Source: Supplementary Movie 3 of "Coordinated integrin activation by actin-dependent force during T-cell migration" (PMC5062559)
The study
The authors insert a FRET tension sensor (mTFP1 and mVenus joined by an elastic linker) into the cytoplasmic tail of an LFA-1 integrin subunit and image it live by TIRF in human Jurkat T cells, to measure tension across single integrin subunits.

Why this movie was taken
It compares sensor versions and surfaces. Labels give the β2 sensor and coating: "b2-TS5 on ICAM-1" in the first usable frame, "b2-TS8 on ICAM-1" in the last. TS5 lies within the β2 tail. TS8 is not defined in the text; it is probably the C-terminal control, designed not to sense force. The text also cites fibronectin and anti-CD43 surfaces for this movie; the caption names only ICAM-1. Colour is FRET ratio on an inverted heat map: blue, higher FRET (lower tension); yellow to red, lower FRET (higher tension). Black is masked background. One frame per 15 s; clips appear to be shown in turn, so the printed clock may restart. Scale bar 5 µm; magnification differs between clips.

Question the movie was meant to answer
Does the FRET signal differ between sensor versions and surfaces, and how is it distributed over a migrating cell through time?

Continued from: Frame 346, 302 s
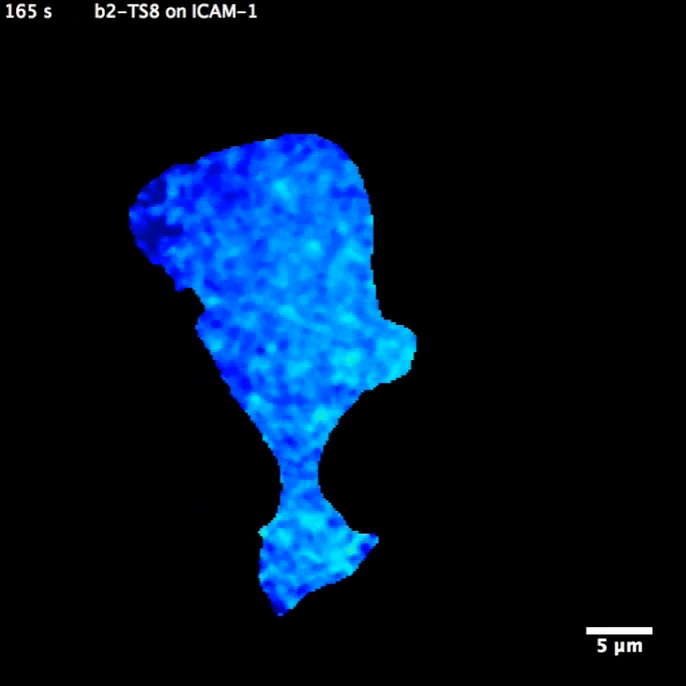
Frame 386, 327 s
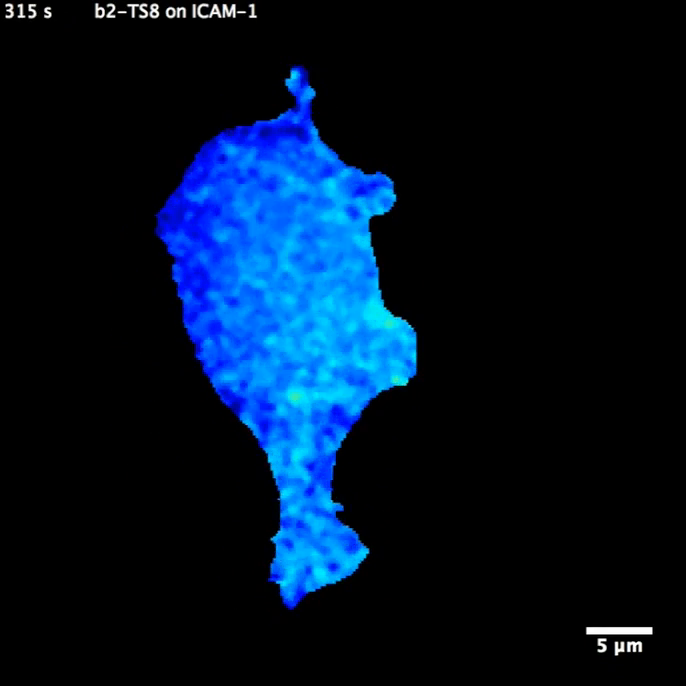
The TS8 cell's advance stalls at an exploratory process while its rear lobe stays anchored. The broad front forms a point by 180 s, which reaches about 5 µm ahead of the old edge by 195 s, probably by actin polymerisation. At 195 s alone, a notch almost 5 µm deep opens behind the front's outer corner and is refilled by 210 s; membrane may have lifted briefly, but the straight edge of the gap could also come from image processing. The process's base fills in by 240 s, but the extension then hooks sideways, forks and thins to a beaded stub by 315 s, suggesting that it failed to consolidate LFA-1 adhesion, though TIRF would also lose membrane lifting off. Meanwhile the outer corner draws in about 2 µm, and a bud on the opposite flank starts at 300 s and is about 2 µm long at 315 s. The neck thins to about 2.5 µm at 225 s and then widens to 4 µm, as expected if pulling between front and rear eases or membrane settles onto ICAM-1.

FRET stays evenly high through protrusion and thinning, once corrected for photobleaching; low spots, including one at the process tip at 285 s, are small and brief. The withdrawing corner remains highest, so I was wrong to tie that gradient to fresh contact: it outlasts the protrusion. It is also present in the uncorrected version in the paper's Movie 7, so correction did not create it; cell geometry or an optical offset could.

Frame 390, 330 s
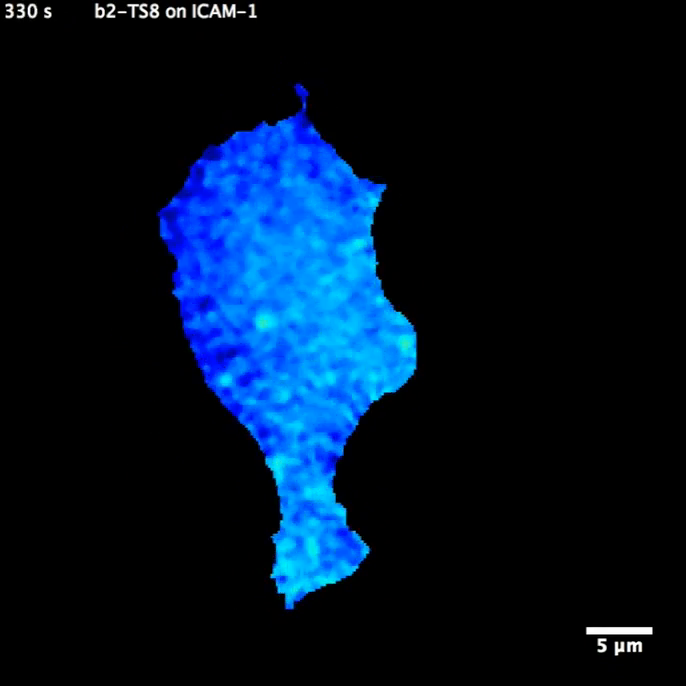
The TS8 cell gives up both of its small protrusions within 15 s while the main contact and rear anchor hold. The beaded process at the front shortens by about 1.4 µm and thins to a filament with a small knob. The rounded bud on the opposite flank collapses to a pointed corner, so it was not the start of a new front. The front margin between the process and the outer corner draws in by up to about 1 µm and turns scalloped, as expected if membrane retracts between a few remaining LFA-1 attachments. Weaker actin polymerisation with continued cortical pull is the likely cause, though membrane lifting off ICAM-1 would look similar in TIRF.

FRET stays high in both withdrawing structures, unlike the low-FRET process seen retracting with TS5. The side-to-side gradient persists, but the small lower-FRET spots have moved, now including one in the interior. They appear without any matching shape change, which suggests background variation rather than load.

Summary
Jurkat T cells crawl by binding ICAM-1 through LFA-1, whose β2 tail can couple to rearward-flowing actin. Force across a suitably placed linker lowers FRET.

The TS5 cell (0–585 s) moved in bursts and changed direction. It shrank until 120 s, then lengthened its contact within single 15 s steps after 120, 165 and 525 s, and reversed between 285 and 315 s, so its old rear became the front. It withdrew the trailing contact after spreading at 180 s and after the reversal. Between bursts it compacted (240 s) or made processes that failed (375–525 s). It was last seen stretched between new lobe and old body. Its low-FRET patches rearranged constantly and predicted neither advance nor retraction reliably.

The TS8 cell (0–330 s) was larger and polarised steadily. Its front merged into one broad edge by 165 s, then stalled at a process that thinned by 330 s, while the rear lobe stayed attached through a neck. Corrected FRET remained high throughout. Actin polymerisation, myosin II contraction and LFA-1 release probably drove both patterns; none was imaged directly.

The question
The movie answers this partly. TS5 FRET is lower on average and two to three times patchier (135 s; still at 525 s), whereas TS8 FRET is nearly uniform and high from 0 to 330 s, even in the neck. This is what β2 load in TS5 would produce if TS8 is the unloaded control. Four limits apply. First, this movie has one cell per sensor, and size, speed and perhaps brightness differ. Second, the TS8 level is corrected for photobleaching: uncorrected, the same cell drifts to clearly lower FRET by 315 s (the paper's Movie 7), so its steady average is partly made by correction, while its evenness is not. Third, margins vary about 1.4 times as much as interiors in both cells, fine patches do not persist for 15 s in either, and TS5's interior patchiness grew late in the clip, as a fading signal would produce. Fourth, in the paper's Movie 4 a TS5 cell with the mutation F754A, probably in the talin-binding NPLF motif (PMC9564206), is smooth but averages no higher FRET than this TS5 cell if the colour scales match, so mean and patchiness need not report the same thing. A stable tension map is not shown. Both clips are labelled ICAM-1, so the surface comparison is unanswered.

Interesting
1. The TS5 contact gained 7–11 µm within 15 s after 165 and 525 s, the second time from a compact state. The similar jump at 315 s is less secure, because the front's outline is cut straight at 300 s. An already extended lamellipod may settle and adhere, rather than grow along the glass. Moderately confident; image a membrane marker in three dimensions alongside TIRF, with and without Arp2/3 inhibition.

2. The TS8 rear lobe stayed anchored for 330 s, while TS5 twice released trailing contact and once reversed. LFA-1 release may differ, perhaps because the inserts alter talin or kindlin binding, or the cells simply differ. Low confidence; compare many cells with both sensors and untagged β2, measuring rear detachment, with myosin II inhibition as a check on contraction.

3. TS8 kept a side-to-side FRET gradient (clear at 330 s) as the shape changed, and it appears with or without bleaching correction. It could reflect cell geometry, sensor crowding or channel misalignment. The gradient is clear, its cause is not; rotate the sample, measure lifetime by FLIM, and vary expression.

